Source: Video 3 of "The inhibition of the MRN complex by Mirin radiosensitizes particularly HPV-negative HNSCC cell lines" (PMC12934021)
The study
The authors combine Mirin, a small-molecule inhibitor of the MRN complex (a sensor of DNA double-strand breaks), with ionizing radiation (IR) in HPV-positive and HPV-negative head and neck cancer cell lines, with healthy skin fibroblasts as control, and test several cell functions including migration.

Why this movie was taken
It is the representative scratch assay of SBLF24, primary human skin fibroblasts from a healthy donor. Cells were grown to confluence in two-well silicone inserts; removing the insert leaves a cell-free gap between two cell layers. Mirin (30 µM) or its solvent DMSO was added, and three hours later some wells received 2 Gy IR. Label-free greyscale images were acquired hourly in a live-cell imaging system; there is no fluorescent marker. Four panels: upper left DMSO control; upper right IR; lower left Mirin; lower right Mirin + IR. The printed clock is dd:hh:mm, with 0 directly after IR; it runs from 0:01:00 (1 h) to 2:23:00 (71 h). No scale is given.

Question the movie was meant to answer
How does the cell-free gap change over time in each of the four treatment conditions, and do the conditions differ?

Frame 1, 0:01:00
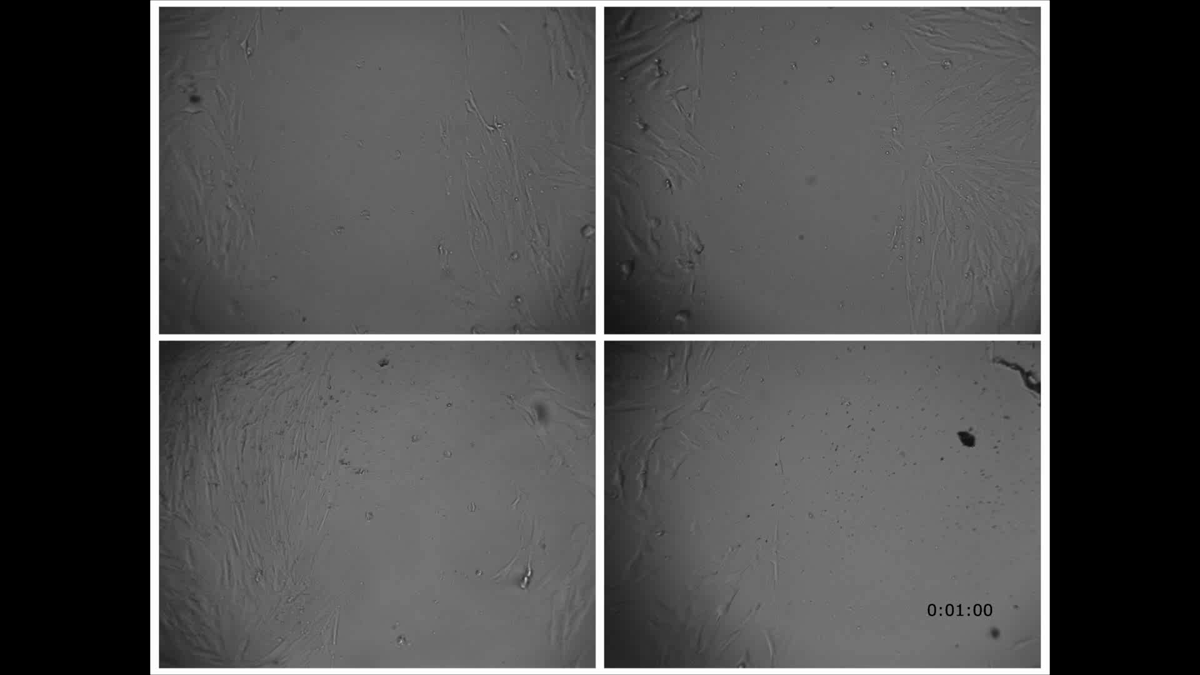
Dermal fibroblasts are spindle-shaped, contact-sensitive cells that repopulate wounds. When the insert is lifted, the edge cells lose neighbours on one side without being torn. In fibroblasts generally, Rac-driven actin protrusion, new integrin adhesions and myosin contraction at the rear then carry cells into the free space largely as individuals, since they lack the tight junctions of an epithelial sheet. Division can add cells over three days, so closure reflects both motility and proliferation. Mirin blocks MRE11 nuclease activity and MRN-dependent ATM activation. Two gray causes double-strand breaks that, with p53 intact, typically halt the cycle more than they stop crawling. The experiment asks whether either treatment, or both, slows refilling in healthy cells.

At 1 h after IR, about 4 h into Mirin, all four gaps are essentially open. The DMSO and IR layers hold elongated, aligned cells, many running along the margin, with only a few small rounded bodies, probably loose cells or debris, in between. The starting points are unequal: Mirin has a dense layer facing a sparse one, while Mirin + IR shows sparse cells on one side and no clear opposite margin, so its gap width cannot be judged. Cells remain spread and attached in every condition, with no obvious acute toxicity.

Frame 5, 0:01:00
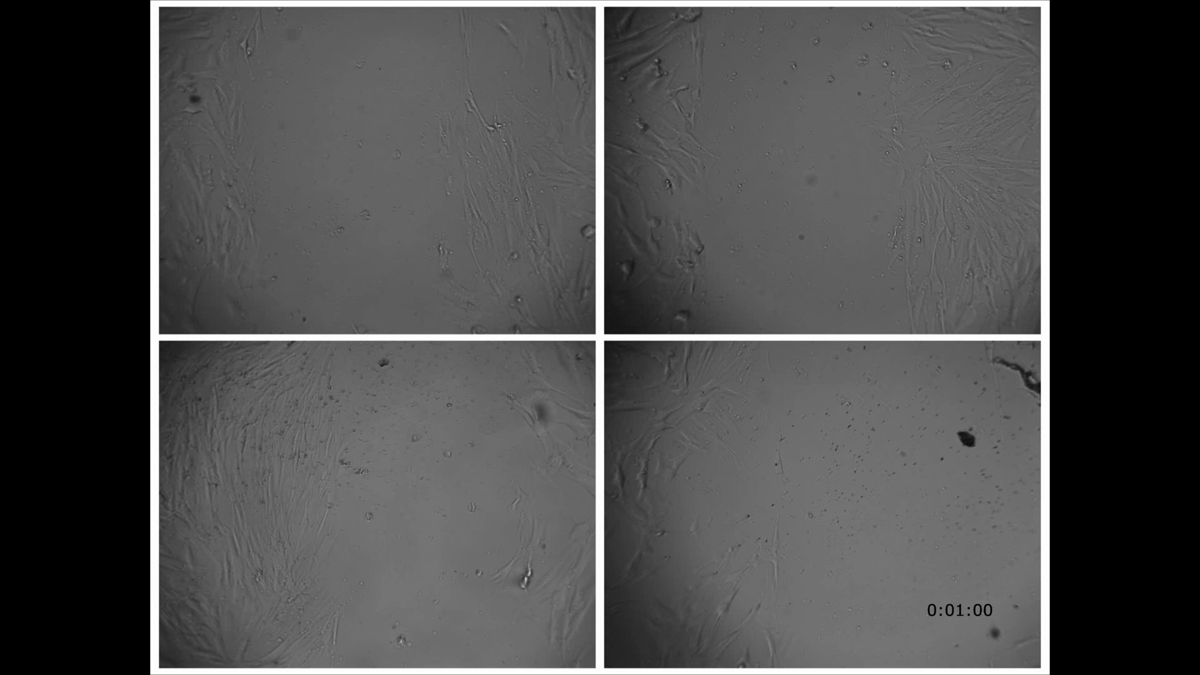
The fibroblasts have not moved. The clock still reads 1 h after irradiation, so this is the same time point held on screen, and it gives no migration rate and no comparison between treatments. Thin, flat cell extensions along the margins, clearest in Mirin + IR, show up better here only because the video compression has eased, so they should not be read as new protrusions.

The clearer view does refine the baseline. In Mirin + IR, very flat, slender cells already lie in front of the more obvious ones, including a branched cell and a thin spindle at the edge of the open area. Well-spread fibroblasts give little contrast without a label, so the leading edge is easily placed too far back. Later advance in this condition should be measured from these faint cells. On the far side, one long, thin process and a cell at the corner of the view are the only hints of an opposing layer, so its margin lies mostly outside the field.

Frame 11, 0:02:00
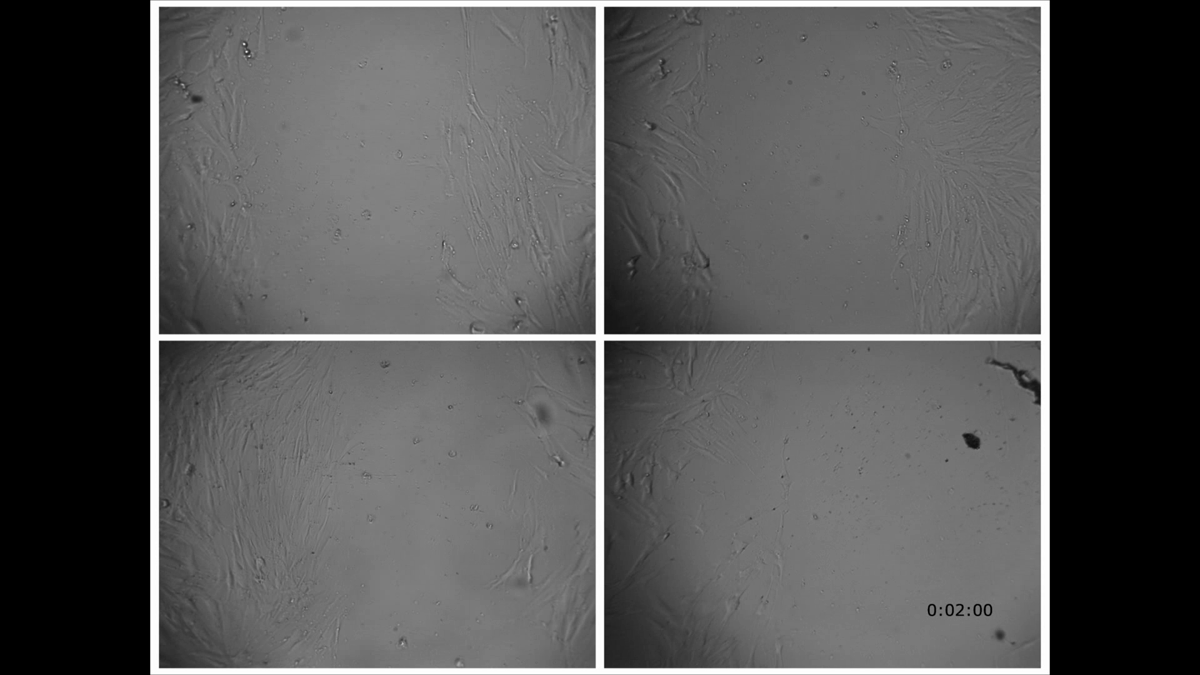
Edge fibroblasts are starting to explore the free space, but the layers behind them have not measurably advanced. In DMSO, a thin process now reaches from one margin into the gap where none was visible an hour ago, and flat cells further along that margin fan out more clearly. A slender extension also projects from the dense margin in the IR well. This fits early polarization: a fibroblast without a neighbour on one side probably pushes actin-rich protrusions forward and tests new adhesions before its body follows. Brighter imaging in DMSO may exaggerate the change.

Within the DMSO layer, a kinked, refractile cell has flattened and straightened alongside its neighbours, so the cells are remodelling their shape and contacts too.

The Mirin and Mirin + IR cells remain spread and attached, with no convincing advance. Two hours after irradiation, the 2 Gy dose has not abolished protrusion, but one hour of change cannot rank the treatments.

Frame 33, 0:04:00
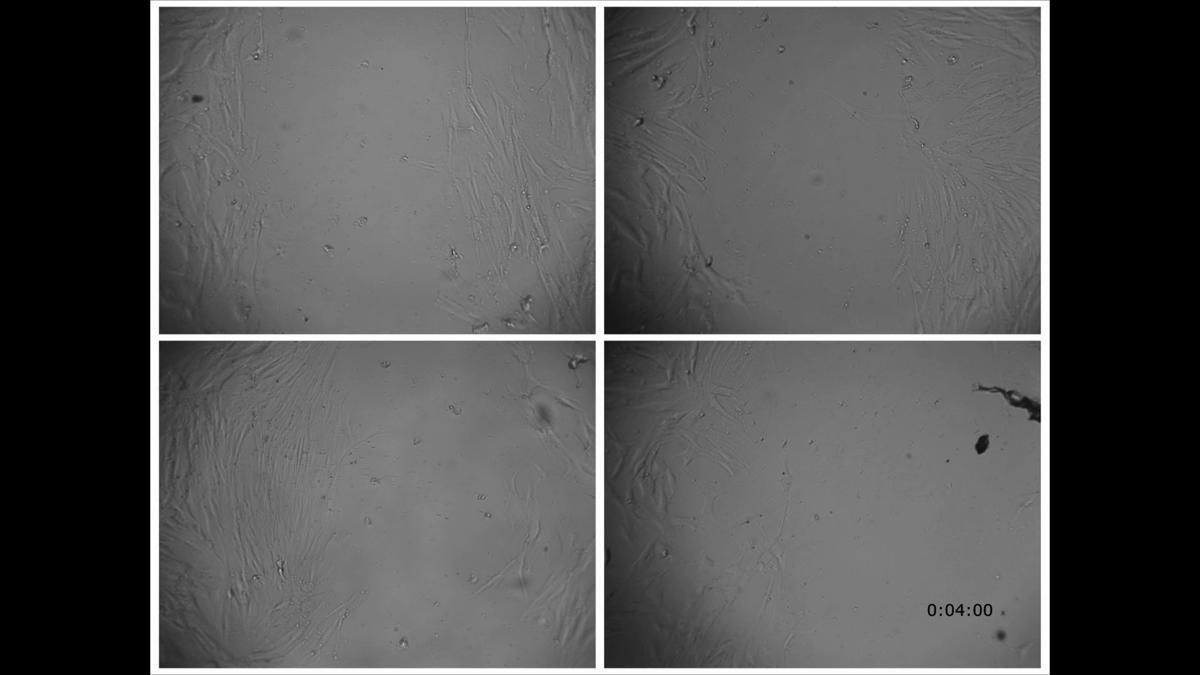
The edge fibroblasts are now turning exploratory processes into sustained, directed protrusion, and all four conditions do it. In DMSO, the slender process seen earlier has persisted and broadened into a forked front, which supports real protrusion rather than an imaging effect. The IR well gives the longest reach: a cell on the denser margin, already extending at 2 h, now stretches a long, tapered process diagonally into the upper gap, while a cell on the sparser margin fans out lower down. In Mirin, a slender cell curves out from the dense margin, and in Mirin + IR the cells of the upper cluster extend further outward.

This probably reflects adhesions holding long enough for actin-driven fronts to gain ground, while most cell bodies remain behind. Neither MRN inhibition nor 2 Gy prevents that step, as expected if crawling does not immediately depend on break repair.

In Mirin + IR, a faint spindle now enters from the far side, joining the few cells already at that edge and supporting an opposing population just outside the view. The gaps themselves remain open, with no convincing difference in closure.

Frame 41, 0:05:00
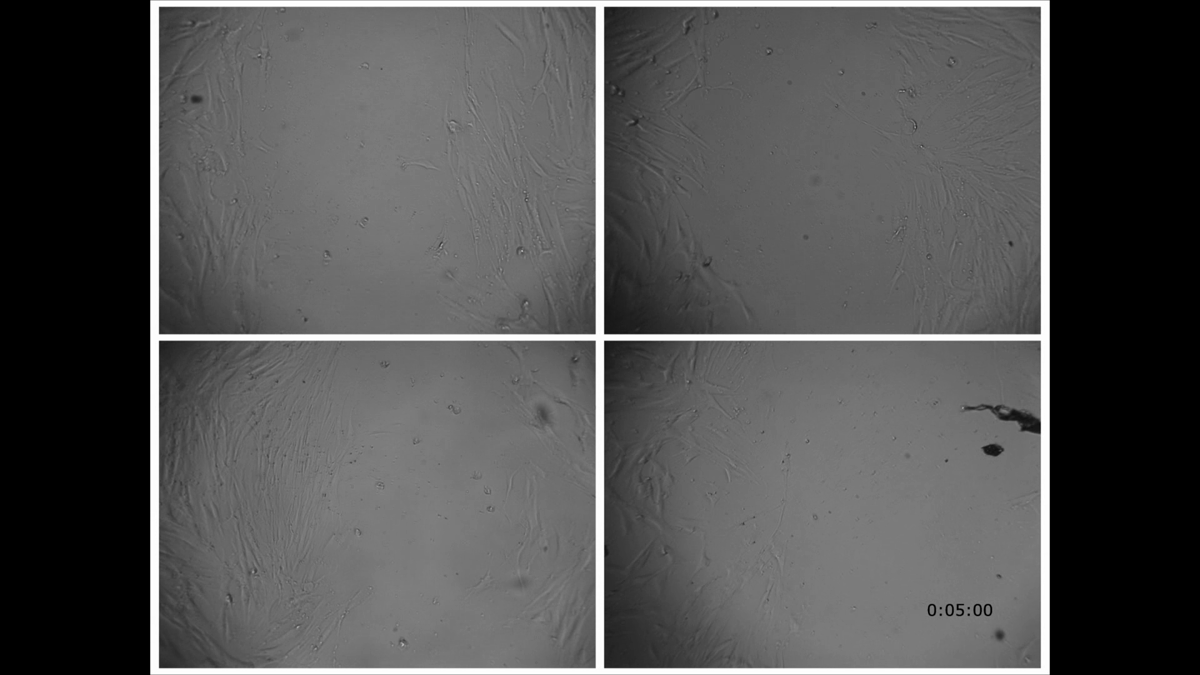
The first edge fibroblasts are now letting go of their neighbours, so whole cells, not just fronts, are entering the free space. In DMSO, the forked front has become a free-standing, slightly curved spindle: its tip is at about the same reach, but its rear has left the margin. In Mirin, the slender cell that curved out from the dense margin an hour ago likewise lies free in the gap. In the IR well, the long cell from the denser side still spans from near its margin into the upper gap, so its rear has not yet followed. Detaching this way probably requires contraction at the rear and release of the adhesions there.

Elsewhere fronts are being reshaped. On IR's sparser margin, the fanned cell has narrowed to one pointed process without clear further advance, and higher up a neighbour sends a new thin extension sideways. Such turnover probably reflects Rac-driven extension competing with Rho-driven contraction, and irradiated cells still do this five hours after 2 Gy.

The branched Mirin + IR cell holds its ground, and the far-side spindle persists, supporting a real cell there. A refractile body at the DMSO margin could be a rounding cell or debris.

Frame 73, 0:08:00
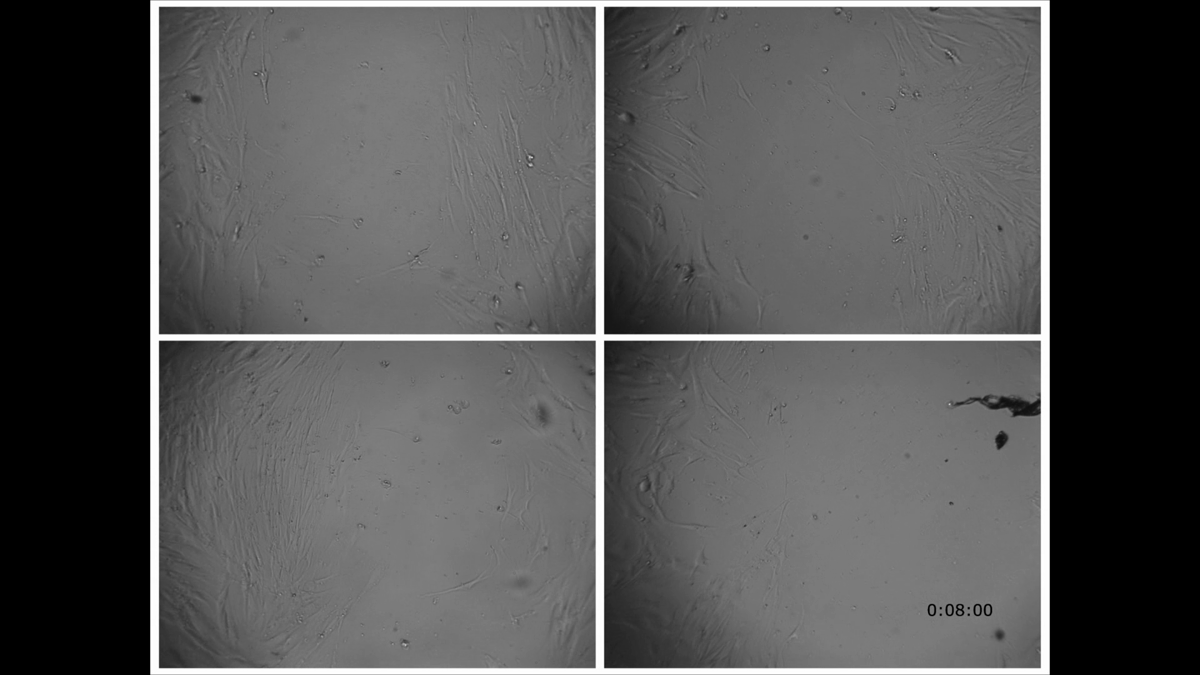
The edge fibroblasts are now migrating as individual spindle cells from both sides, and 2 Gy or Mirin alone does not block it. In the IR well, the long cell from the dense side has pulled its rear free and lies in the upper gap, while another spindle stands ahead of the sparser margin; both have been separate since about 6 to 7 h. In Mirin, the slender cell from the dense side is still out in the gap, and a spindle from the sparse side now lies well inside it. Bodies have therefore followed fronts, which probably requires rear contraction and adhesion release.

In DMSO, elongated cells lie in the lower gap, one touching the refractile body noted earlier. That body has lain in the same place since 1 h, so the cell has met a loose body rather than brought it along. The free-standing DMSO spindle has shortened over three hours to a faint trace beside a small refractile body, so it has thinned or contracted rather than advanced.

In Mirin + IR, the cells extend and rearrange, but no comparable pioneer stands out, and the far-side spindle is no longer distinct. That well's uneven start prevents reading this as slowing.

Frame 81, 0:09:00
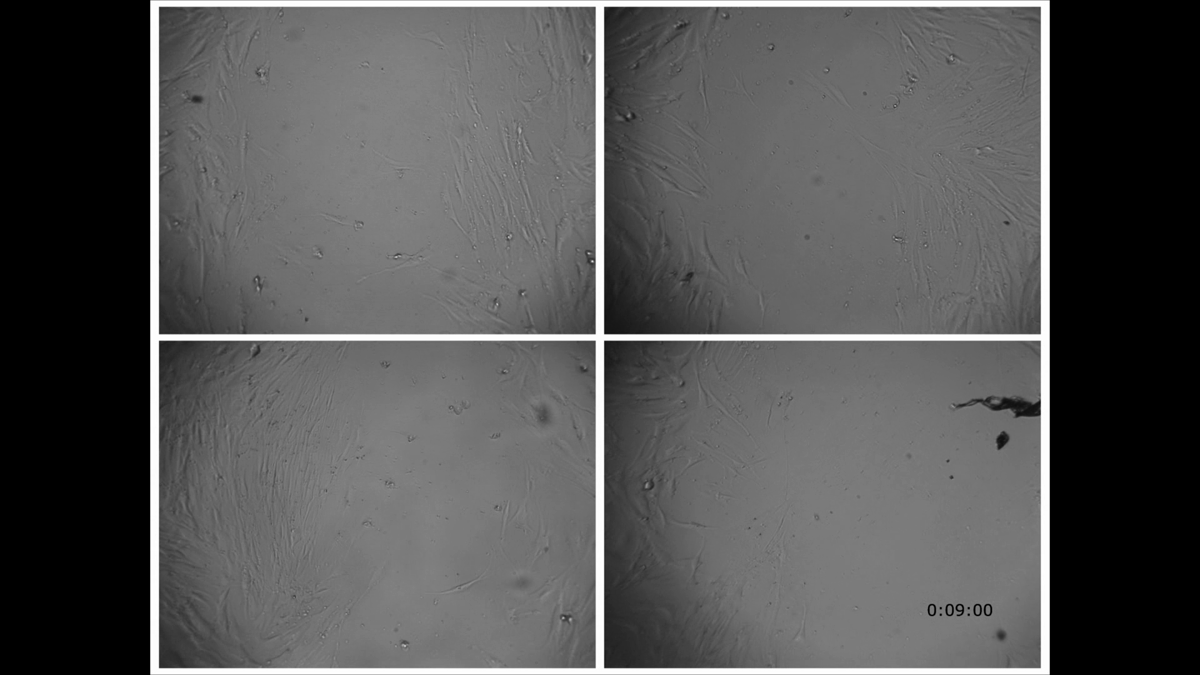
Migration is now cycling through extension and retraction, with individual cells gaining or giving up reach while the gaps stay open. In DMSO, a slender spindle lies again in mid-gap, just where the first detached cell had faded to a trace an hour ago, so this is most likely the same cell respreading rather than a new arrival. Lower in that gap, a spindle has shortened at one end while the other stays by the loose refractile body, as a contracting cell would after releasing adhesions. On the neighbouring branched cell, a refractile body has shifted along its length while the long process stays put.

Near the upper DMSO margin, a tapered cell has pulled in its tail and become compact. This may be retraction, rounding before division or early detachment; no daughters are visible.

The IR pioneer from the sparser margin has changed from a spindle to a branched shape, so it is still re-polarizing, while the dense-side cell remains stretched in the upper gap. The Mirin pioneer is slightly shorter but barely displaced, and the Mirin + IR front changes little. None of this separates the treatments.

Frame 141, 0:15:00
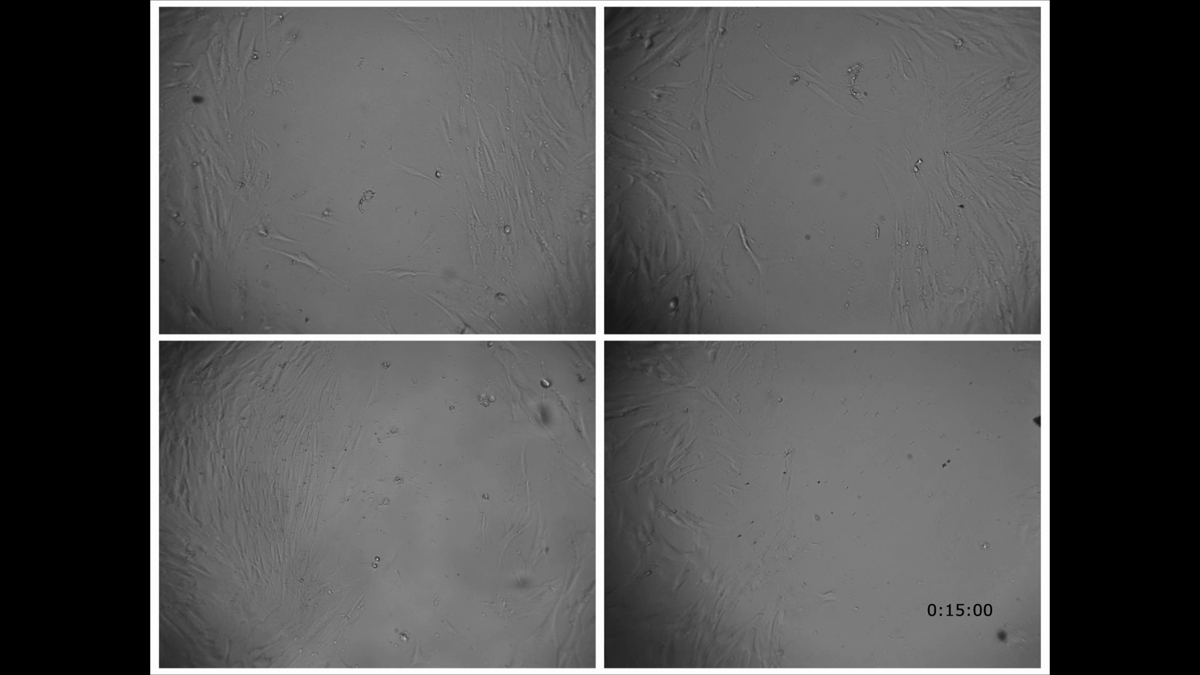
The fibroblasts keep entering the free space one by one, at different rates, with no solid front advancing. In DMSO, a robust spindle has emerged from the sparser margin into the lower gap, then changed little over the last few hours. The neighbouring lower spindle shortened, branched and stretched out again across the gap, as expected if a cell drops one set of adhesions and re-polarizes. Its refractile body separated early on, so that was probably carried debris rather than part of the cell. The first detached DMSO cell is still a spindle in mid-gap, so its earlier fading was not loss.

In the IR well, the cell that left the dense side is now a long spindle spanning much of the upper gap, so 2 Gy still permits extensive elongation and travel 15 h later. The Mirin pioneer from the sparse side is no longer distinct where it was, having turned back, moved or flattened; slender cells still front both margins. In Mirin + IR, a small flat cell lies ahead of the lower front, the first hint of a pioneer there.

All gaps remain open. No daughter cells can be identified, so the visible progress mainly reflects crawling and spreading, without a clear treatment ranking.

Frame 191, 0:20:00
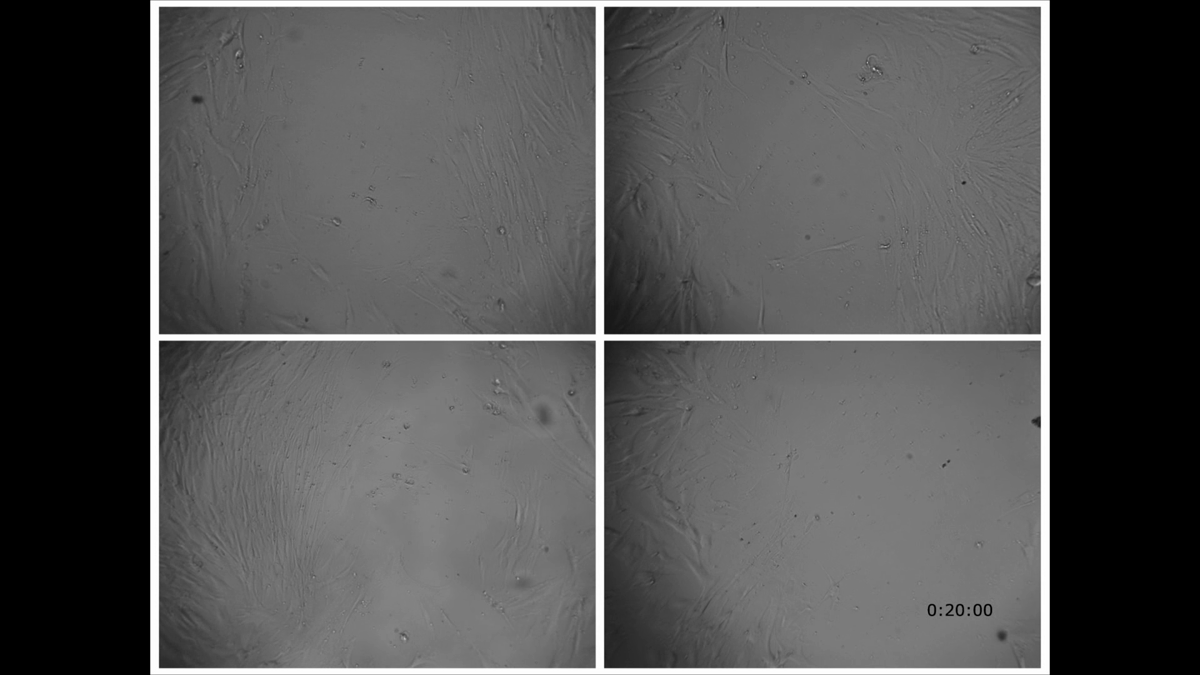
Proliferation now probably joins crawling in refilling the gap. In DMSO, the robust lower pioneer went from a spread spindle to a bright, compact doublet at 17 h, and an hour later two cells lay end to end at that site, still joined by a thin strand. Rounding, pairing and respreading as two fit mitosis, as a cell gives up most adhesions to divide and then rebuilds them. Similar short-lived refractile pairs appear at DMSO's margins. On Mirin's sparse side a flat cell is replaced by two bright bodies at 20 h, and one brief bright cluster appears in IR's dense layer at 17 h; neither can yet be followed to daughters, so division under 2 Gy or Mirin remains unproven.

In the IR well, the upper spindle, which came off the dense side earlier, is still out in the gap, while flat dense-side cells now spread up around its trailing end. A spindle in the lower mid-gap probably left the sparser margin, already standing off it by 16 h. Irradiation thus still permits sustained migration. Mirin's sparse side changes modestly. In Mirin + IR, long cells fan out ahead of the lower front, and cells enter from the far side, supporting an opposing layer. All gaps remain open, with no fair ranking.

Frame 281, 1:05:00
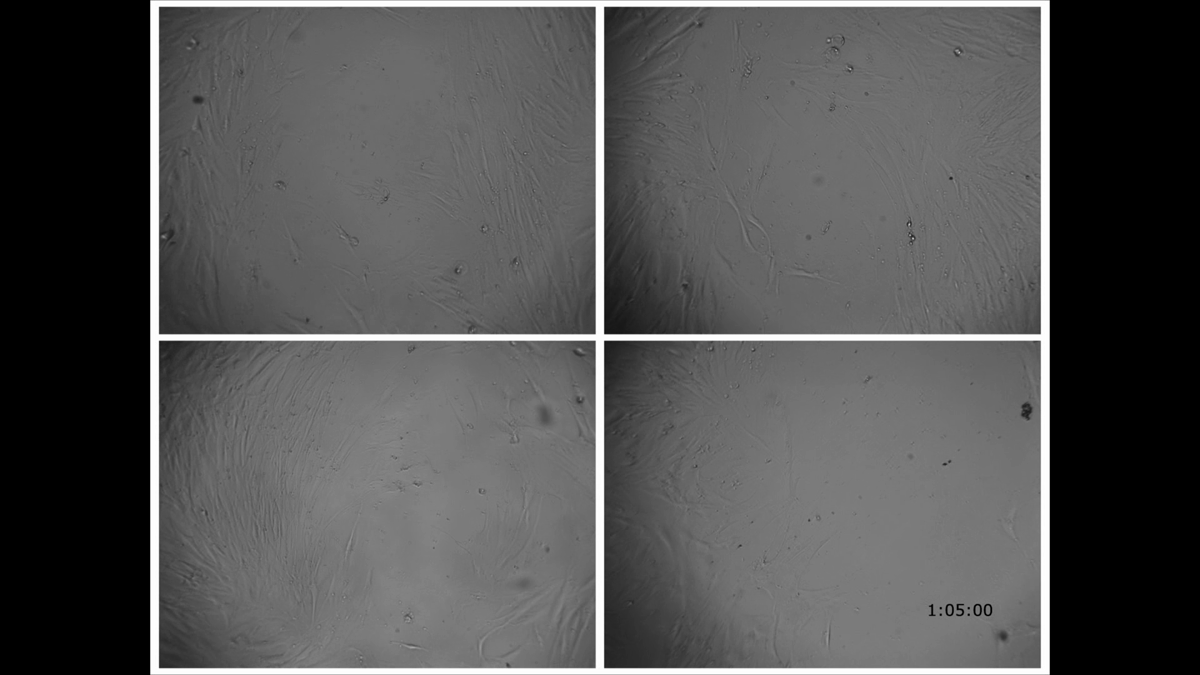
The fibroblasts are now refilling their gaps by sustained crawling, and division very probably adds cells after irradiation as well as in the control. In the IR well, a flat cell on the sparser margin rounds up at 25 h, held by thin retraction fibres, and an hour later branching, spread cells occupy the site, the sequence expected of mitosis. A cell in the dense layer rounds for one hour at 24 h too. In other human fibroblasts, mitosis recovers 6 to 12 h after 1.5 Gy, then falls below a quarter of control by 24 h (PMC1440780), so a few divisions now are plausible. Mirin's sparse side has a bright pair at 24 h, and in Mirin + IR cells near the front round and respread between 23 and 27 h.

In DMSO, flat spindles from the dense margin reach mid-gap and others populate the lower gap, leaving the upper part emptiest. In the IR well, long wavy cells have moved off the sparser margin, and dense-side cells curve into the upper gap. The bright bodies lingering there persist for hours, so they are debris or dead cells.

Mirin's sparse side has filled out at its lower end, and cells stand ahead of its dense front. Mirin + IR advances modestly, with a distinct flat cell now on the far side. All gaps remain open.

